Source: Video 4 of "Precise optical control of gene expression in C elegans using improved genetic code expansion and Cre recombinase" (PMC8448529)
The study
The authors make a light-activated (photocaged) Cre recombinase in C. elegans by incorporating photocaged lysine (PCK). A 365 nm laser uncages Cre in chosen touch neurons (PLML, PLMR or both), switching on the red-light-gated channel Chrimson::mKate2. They then film behaviour under 617 nm light.

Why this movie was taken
It belongs to a set comparing animals with Chrimson in both PLM neurons, in one, or not switched on. These are mock-treated worms: grown on PCK, then on all-trans-retinal (ATR, the channel's cofactor), but without laser uncaging of Cre. Single panel, transmitted-light view of freely moving adults (dark) on an agar plate with a thin bacterial lawn, inside a copper ring (inner diameter 17 mm). No fluorescence is shown. The whole plate is illuminated with 617 nm light; in the related repeated-stimulation assay, pulses were 1 s at 74 mW/cm2 every 30 s, but the pulse settings and times for this clip are not stated. No clock or scale bar is visible.

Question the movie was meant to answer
How, if at all, does the movement of these mock-treated worms change when the light is delivered?

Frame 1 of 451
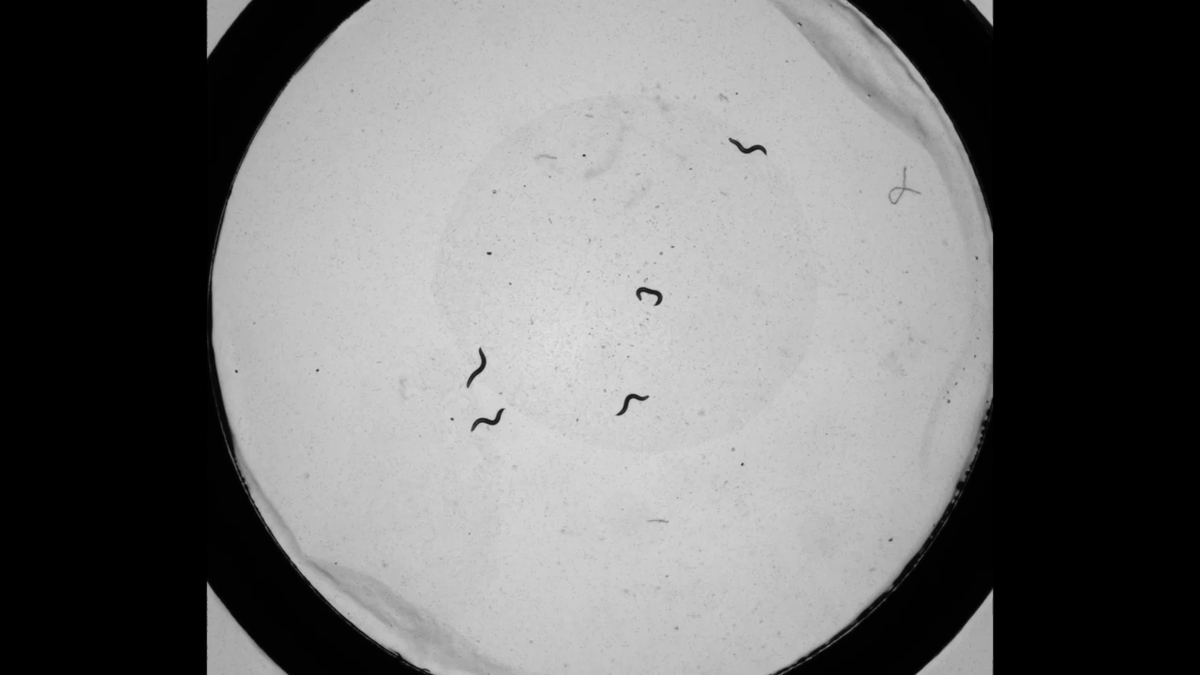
Five adult worms carry a touch circuit that should have no light sensor in it. The two PLM neurons, in the tail on the left and right, normally sense gentle posterior touch through MEC-4 channels. From other work, PLM excites the forward command interneurons, notably PVC, and inhibits those for backing, so a tail touch makes the worm speed forward or switch from reverse to forward. Motor neurons then drive alternating dorsal and ventral muscle contraction, which passes along the body as a wave.

In these mock-treated animals Cre should have stayed caged, so PLM should lack Chrimson, and ATR should have no channel to serve. The worm's own photoreceptor, LITE-1, responds mainly to UV and blue light. The 617 nm light therefore tests for leaky Cre, or for any general reaction to light or heat.

Three worms lie across the edge of the lawn (one alone, two as a pair) and one lies inside its lower part; all four hold the shallow S-shaped bends of ordinary crawling. The fifth, in the middle of the lawn, is bent into a deep C, probably mid-turn or in a tight foraging bend. One end of each body tapers to a fine tail and the other is blunter and paler, probably the head. A single frame cannot show speed or direction, nor whether the light is on, so I take this as the provisional baseline.

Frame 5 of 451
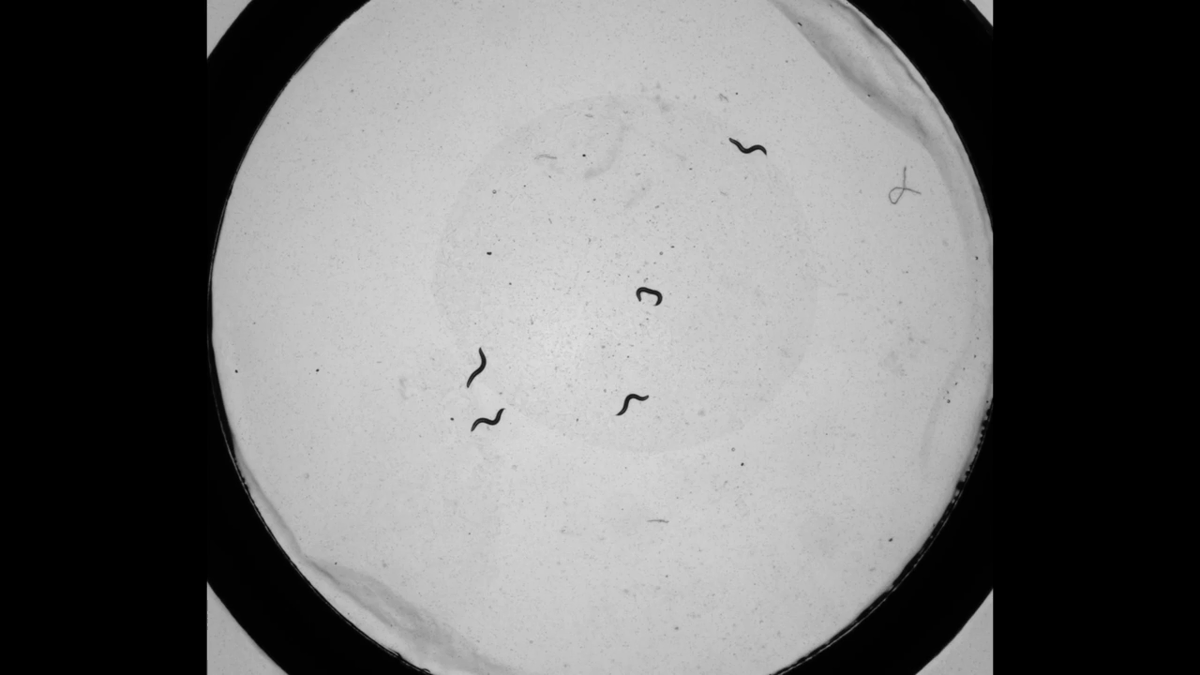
All five worms keep essentially the same position and body bends over these four frame steps, including the deep C of the animal in the lawn, so no reversal, forward acceleration or new turn has begun. From other work, a crawling worm takes roughly one to a few seconds per undulation on agar, and slows further on food. With no clock, the unchanged postures could mean that too little time has passed for the muscle wave to advance visibly, or that the worms are pausing. The C bend therefore remains unresolved between a turn and a held foraging posture.

Nothing in the frames shows whether the 617 nm light is on or off. The unchanged postures fit PLM neurons without working Chrimson, but do not yet test it: stimulus timing is unknown, and the interval may be too short for any touch response to show.

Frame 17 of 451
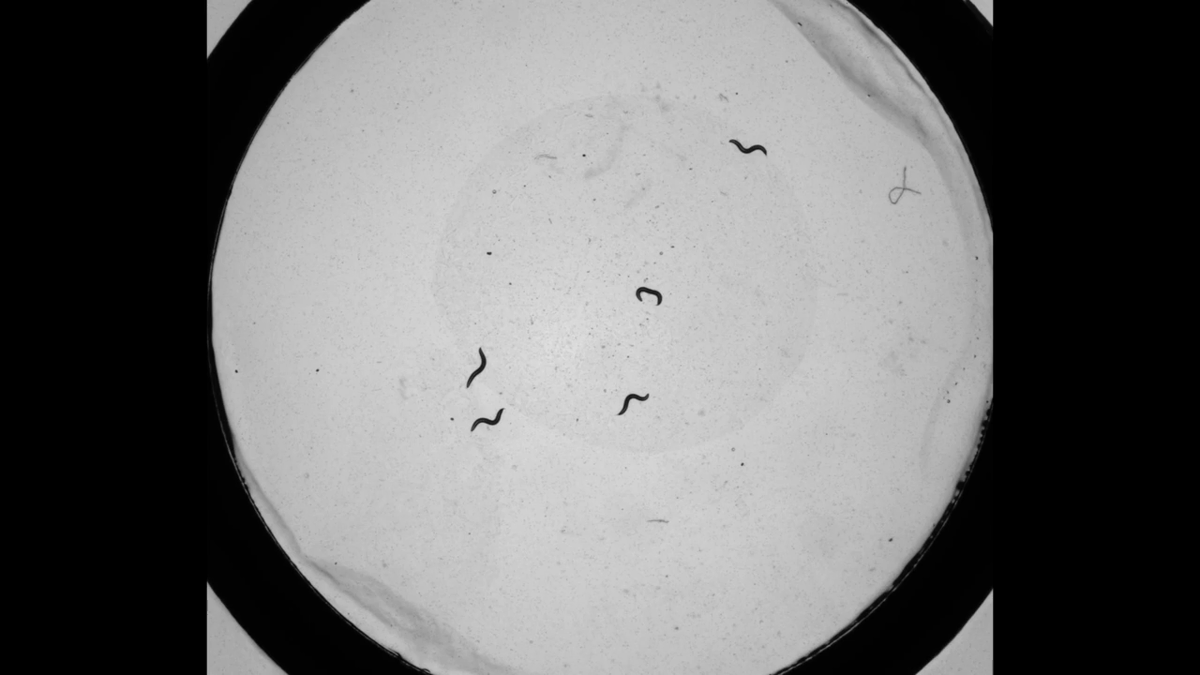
The worms are in a low-activity state, but two are already creeping. The C-shaped worm slides slowly forward around its own bend, its fine tail drawing in by about 40 µm as the body follows the blunter head into the hook. The worm in the lower part of the lawn edges about 20 µm along its track toward the lawn interior, with its fine tail trailing, so it too is crawling forward.

The lone worm at the lawn's edge bends its head slightly further into the lawn while the rest of its body keeps its curves, probably a foraging head bend from a small shift in dorsal-ventral muscle balance. The pair at the other edge scarcely move. No animal surges or reverses, so nothing resembles PLM-driven escape. That fits absent Chrimson, but light delivery cannot be confirmed here.

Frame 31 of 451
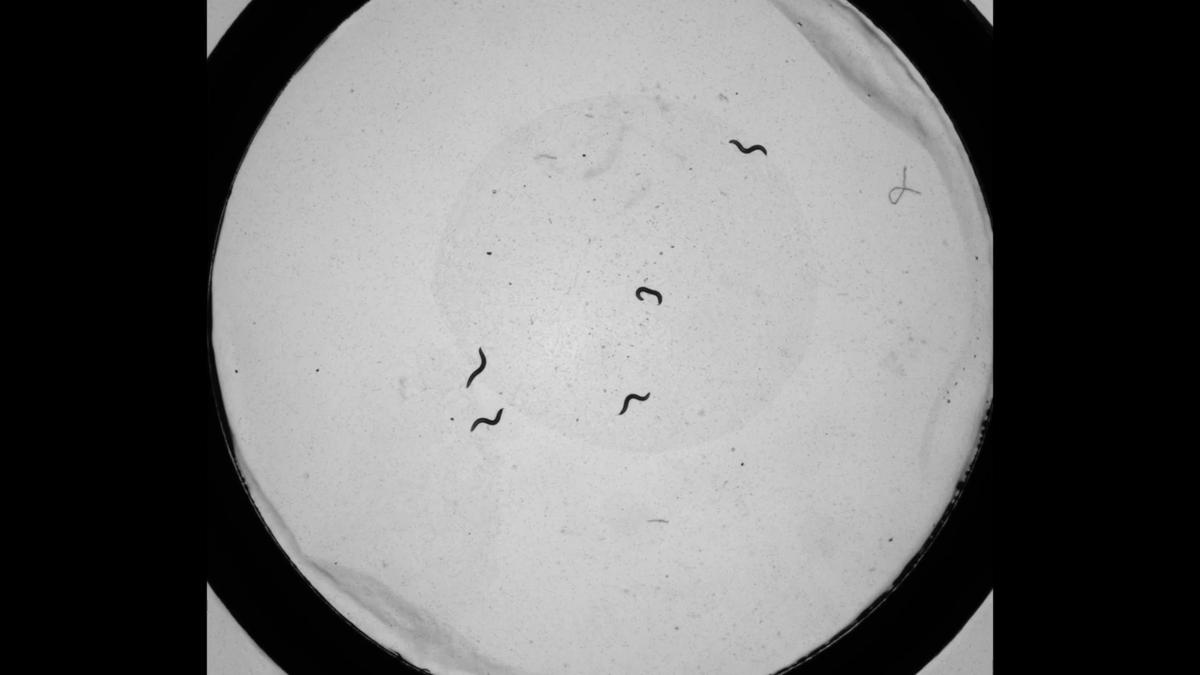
Two worms keep creeping forward and the others make only small movements of the body ends. The animal in the lower part of the lawn edges another 20-30 µm along its own curved track, blunter head first and fine tail trailing, with its bends almost preserved.

In the C-shaped worm, the head curls further into the hook while the tail is drawn along behind it, so it is crawling slowly around its own bend rather than releasing it. One of the pair near the lawn's edge shifts its ends by up to about 20 µm. The other two hold almost still, apart from a small head movement in the lone worm at the lawn's edge.

From other work, food promotes such dwelling, partly through serotonin from NSM neurons; that is probably relevant for the worms on the lawn. No worm accelerates abruptly, so there is no sign of PLM activation, though light timing remains unknown.

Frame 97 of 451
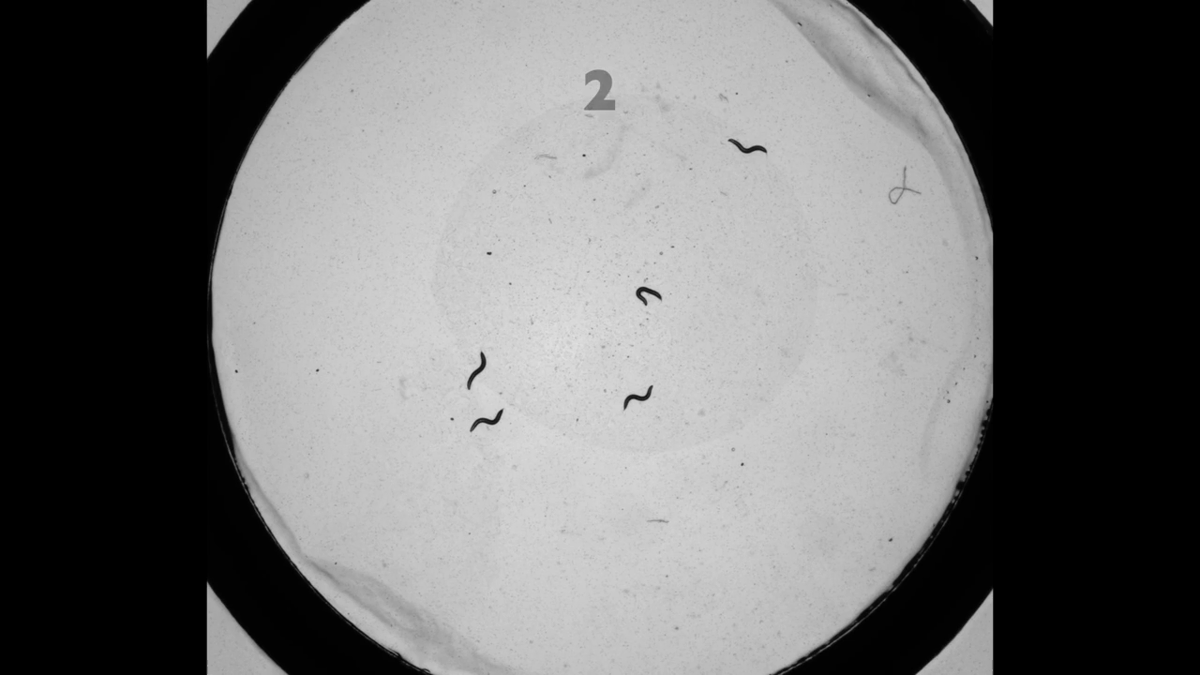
The worms are still dwelling slowly and spontaneously. A countdown, at "3" and now "2", has appeared on the plate, presumably leading to the 617 nm light. Everything so far is therefore probably pre-stimulus baseline, and the lack of escape noted earlier does not test PLM.

The C-shaped worm creeps about 0.12 mm forward around its own bend: its head curls tightly into the hook, then turns out of it as the tail follows and straightens. Bending passes along the body from head to tail, as sequential dorsal and ventral muscle contraction would produce.

The worm in the lower lawn has advanced head first by about 0.15 mm along its track. If each count lasts about a second, that is roughly 70 µm per second, consistent with dwelling on food. The upper of the lawn-edge pair, still at first, slides forward toward its neighbour by about 60 µm, showing that a resting worm can start and stop such a slide without any stimulus. The other two scarcely move apart from the ends. Any response must stand out against this low, uneven activity.

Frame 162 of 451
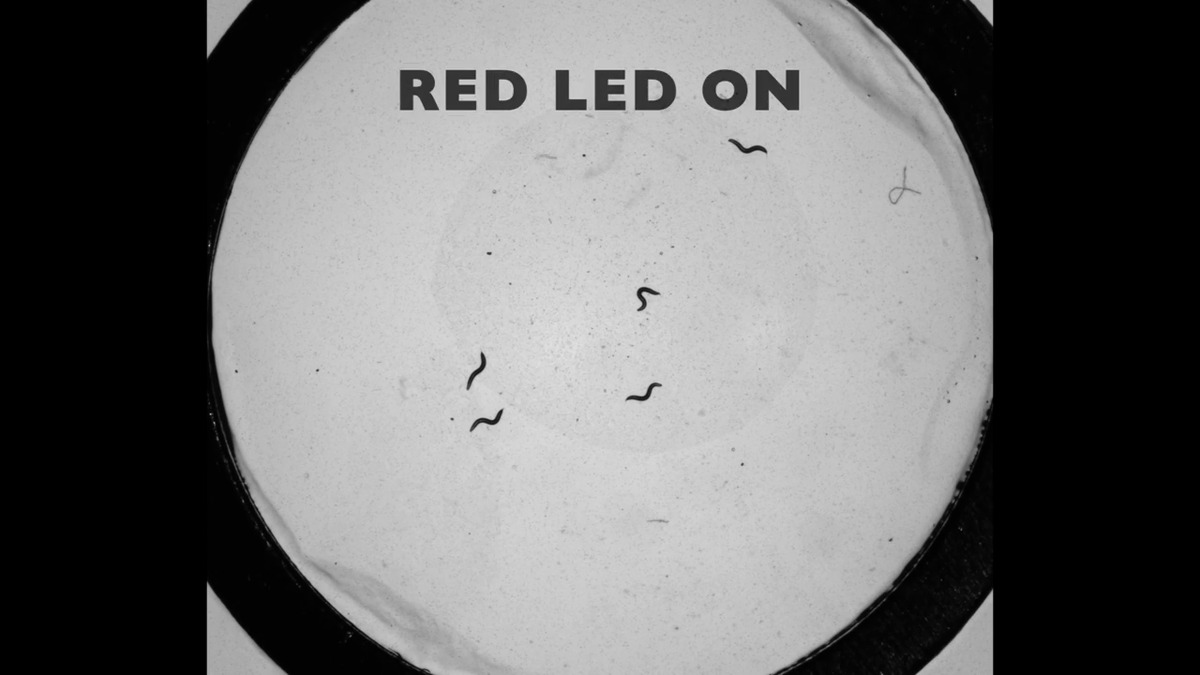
The 617 nm light has been on for about ten frames, and no worm shows a touch response. "RED LED ON" follows the count of "1", and extra light appears on the copper ring from frame 153, so the earlier frames were baseline. If each count is one second, that is about 0.3 s of light.

The formerly C-shaped worm has become more S-shaped: its head creeps into an opposite bend and its tail follows, a forward crawl of about 0.13 mm carried by alternating dorsal and ventral contraction and under way before the light. The lower-lawn worm has crawled forward a further 0.2 mm or so, at nearly 3 µm per frame before the light and about 4 µm per frame around its onset. The upper of the pair finishes its short forward slide well before the light. The other two barely move.

In the companion movie of animals with Chrimson in both PLMs, worms jump to roughly 10-16 µm per frame within about ten frames. Nothing like that happens here, as expected if caged Cre left PLM without Chrimson. The lower-lawn worm's small quickening is within reach of its own fluctuations, so a weak effect is neither shown nor excluded.

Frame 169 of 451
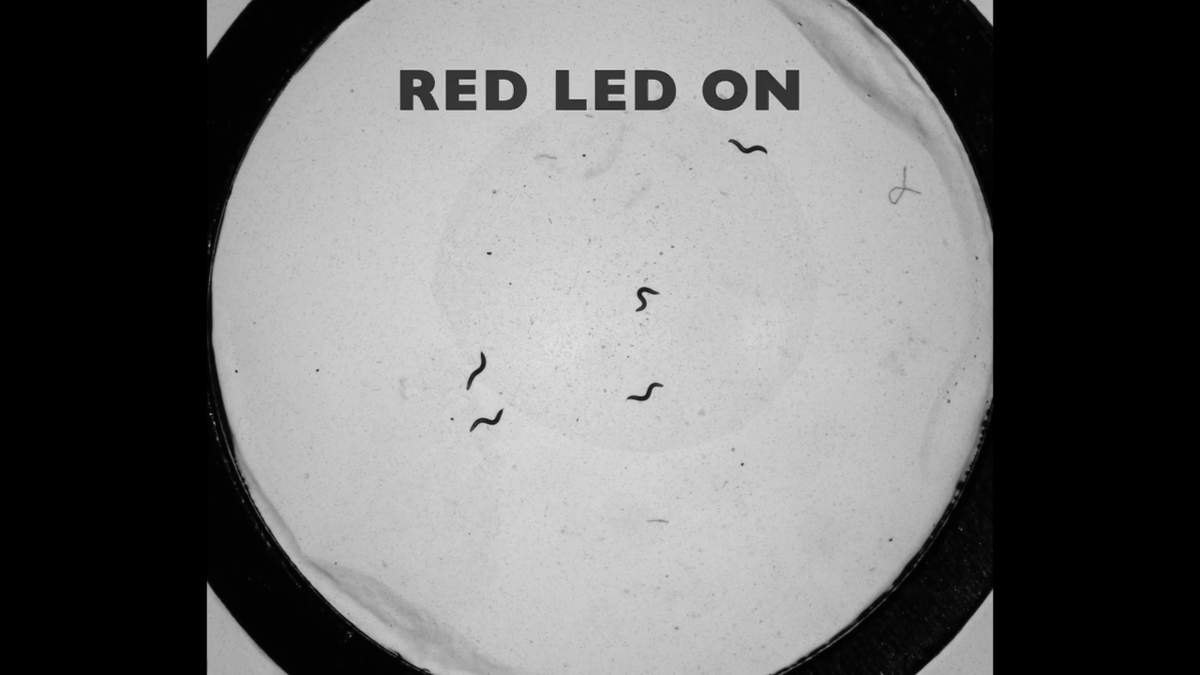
The worms carry on their slow dwelling in the light, and none shows a touch response. The lower-lawn worm creeps about 20 µm further forward along its track, in the same direction as before the light. The central worm keeps its S shape and slides forward by about as much along its own bend. The pair at the lawn edge and the worm nearest the ring hold their postures. No animal reverses, surges or starts a new bend.

The light has now been on for about 17 frames, or half a second if each count lasts one second. In other optogenetic work, Chrimson depolarises neurons within milliseconds, but the signal must still pass through command interneurons and motor neurons before muscle moves the body. In the companion movie of animals with Chrimson in both PLMs, that whole chain takes less than about ten frames, and by this stage those worms are crawling at about 10-16 µm per frame. Here the crawlers move at only about 3 µm per frame. That is good evidence that PLM lacks functional Chrimson and shows no instant startle to light or heat, though a slower or weaker response is still possible.

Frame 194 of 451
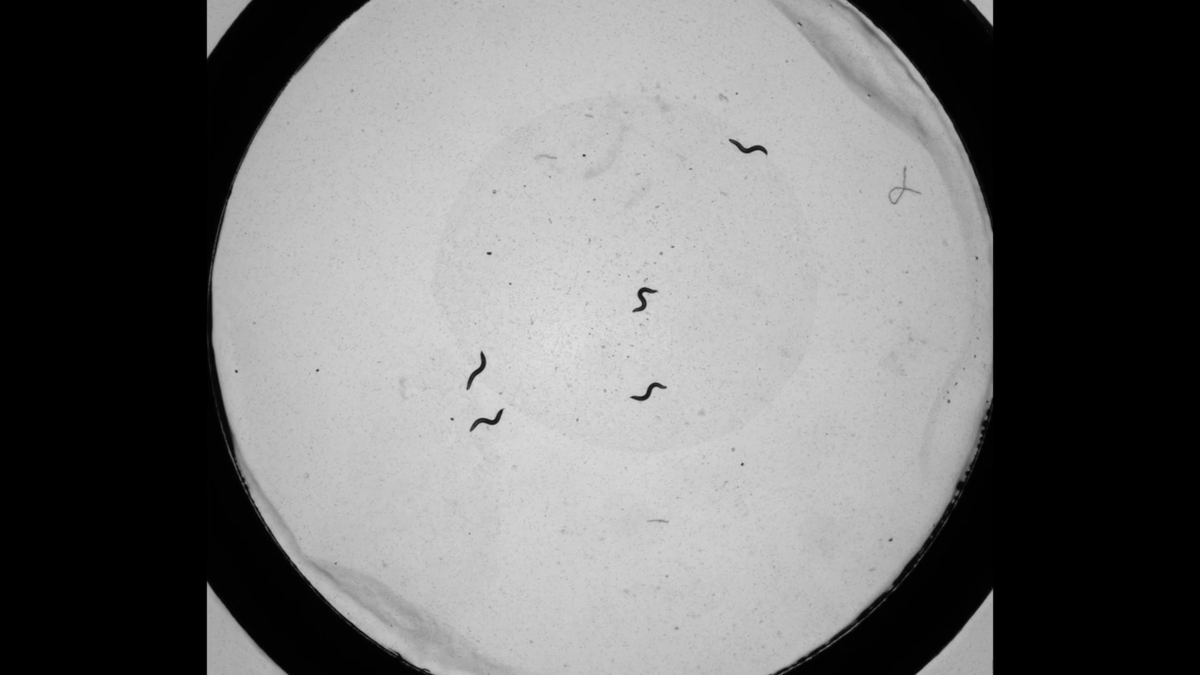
The worms have now passed through the whole light pulse with no touch response. The extra light on the copper ring ended at frame 184, after 32 frames, roughly 1 s if each count was a second.

The lower-lawn worm crawls a further 85 µm or so forward, at 3.5-4 µm per frame during the light against about 2.5 before it. The central worm also moves a little faster, at about 3 instead of 2 µm per frame, its head advancing slightly in the same body wave. The other three hold their postures apart from small head movements.

These gains are small, within or just above the earlier fluctuations, whereas worms with Chrimson in both PLMs in the companion movie crawl several times faster under the light. The three resting worms are the clearest test, since any surge would stand out, and none comes. This fits caged Cre leaving PLM without functional Chrimson, and argues against a strong reaction to red light or heat. A slight quickening of animals already crawling, by light, heat or chance, cannot be settled from two worms. A delayed, post-pulse response remains to be checked.

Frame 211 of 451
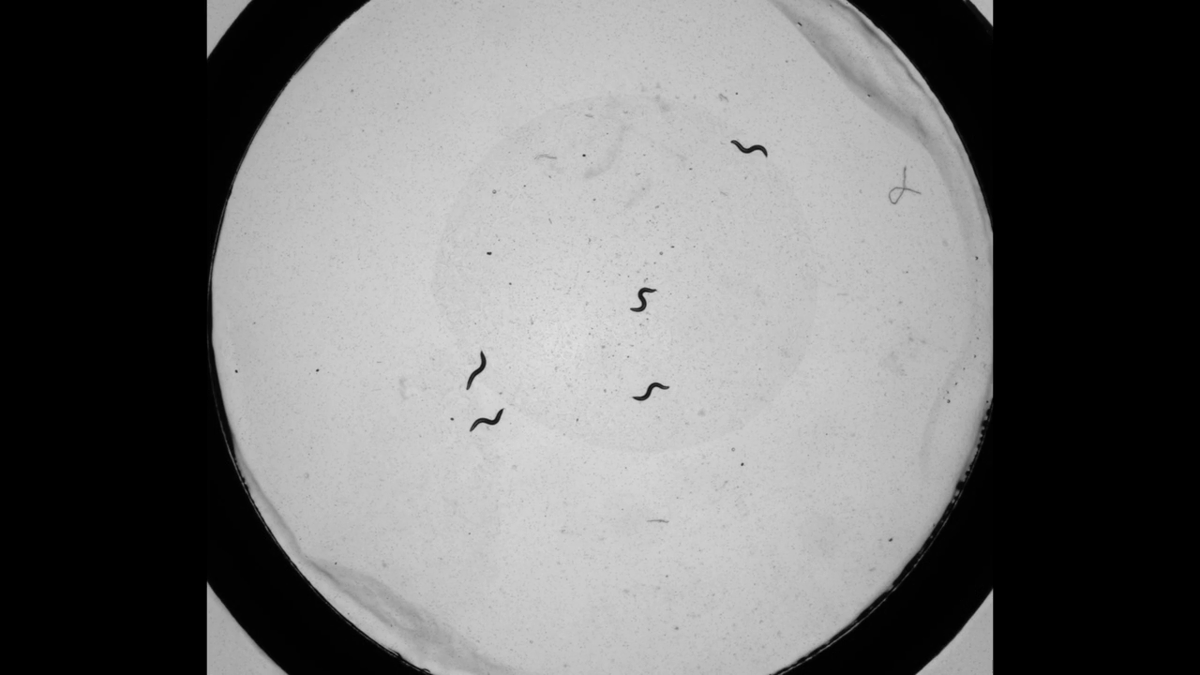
One resting worm starts to back up slowly after the light has gone off. The worm nearest the ring, still until now, draws in its head by about 50 µm while its fine tail pushes on into a deeper bend, a tail-first slide of about 50 µm that gathers pace from about half a second after the pulse, if each count was one second. Its command circuit has probably tipped toward backing.

Backing is the opposite of what PLM drives, and the slide is slow, about 3 µm per frame, so PLM-driven escape is unlikely. Its timing leaves a weak late reaction to light or heat possible, but a spontaneous short reversal is as likely from one animal.

The lower-lawn worm crawls another 50-60 µm forward, about 3.5 µm per frame, so the end of the pulse has not changed its direction. The central worm's head pushes further into its bend by a similar distance while its tail follows, continuing the forward body wave. The lawn-edge pair stays almost still.

The absence of a forward surge in any animal strengthens the reading that PLM lacks functional Chrimson, although behaviour alone cannot exclude weak, leaky expression.

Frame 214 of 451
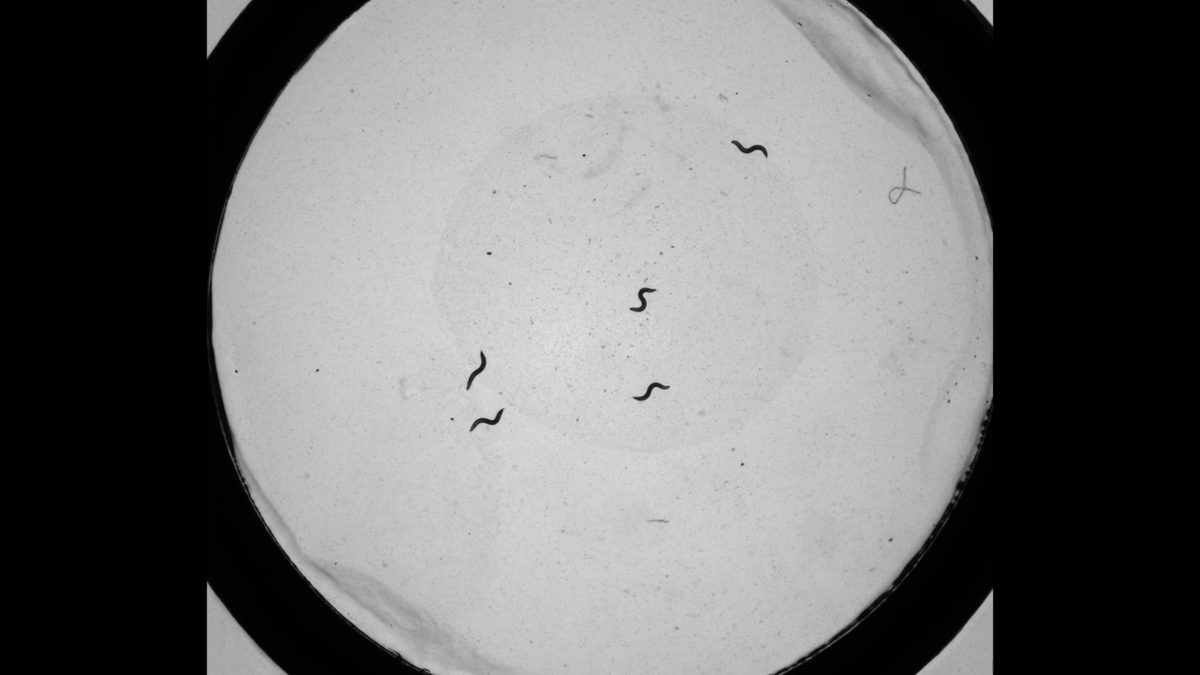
The worms change little over these three frames, and nothing sudden follows the light. The worm nearest the ring is probably still backing, by only about 10 µm, with its head drawn in slightly further and its bends kept. At that pace, about 3 µm per frame, its backward circuit drives a creep rather than an escape.

At the lower-lawn worm's pace its motor circuit would move it only about 10 µm forward, so its apparent stillness does not mean that it has paused. The other worms hold their places.

If each count lasted a second, the interval is only about 0.1 s, too short to show whether the backing will go on. The result adds little to the earlier evidence that PLM lacks functional Chrimson.

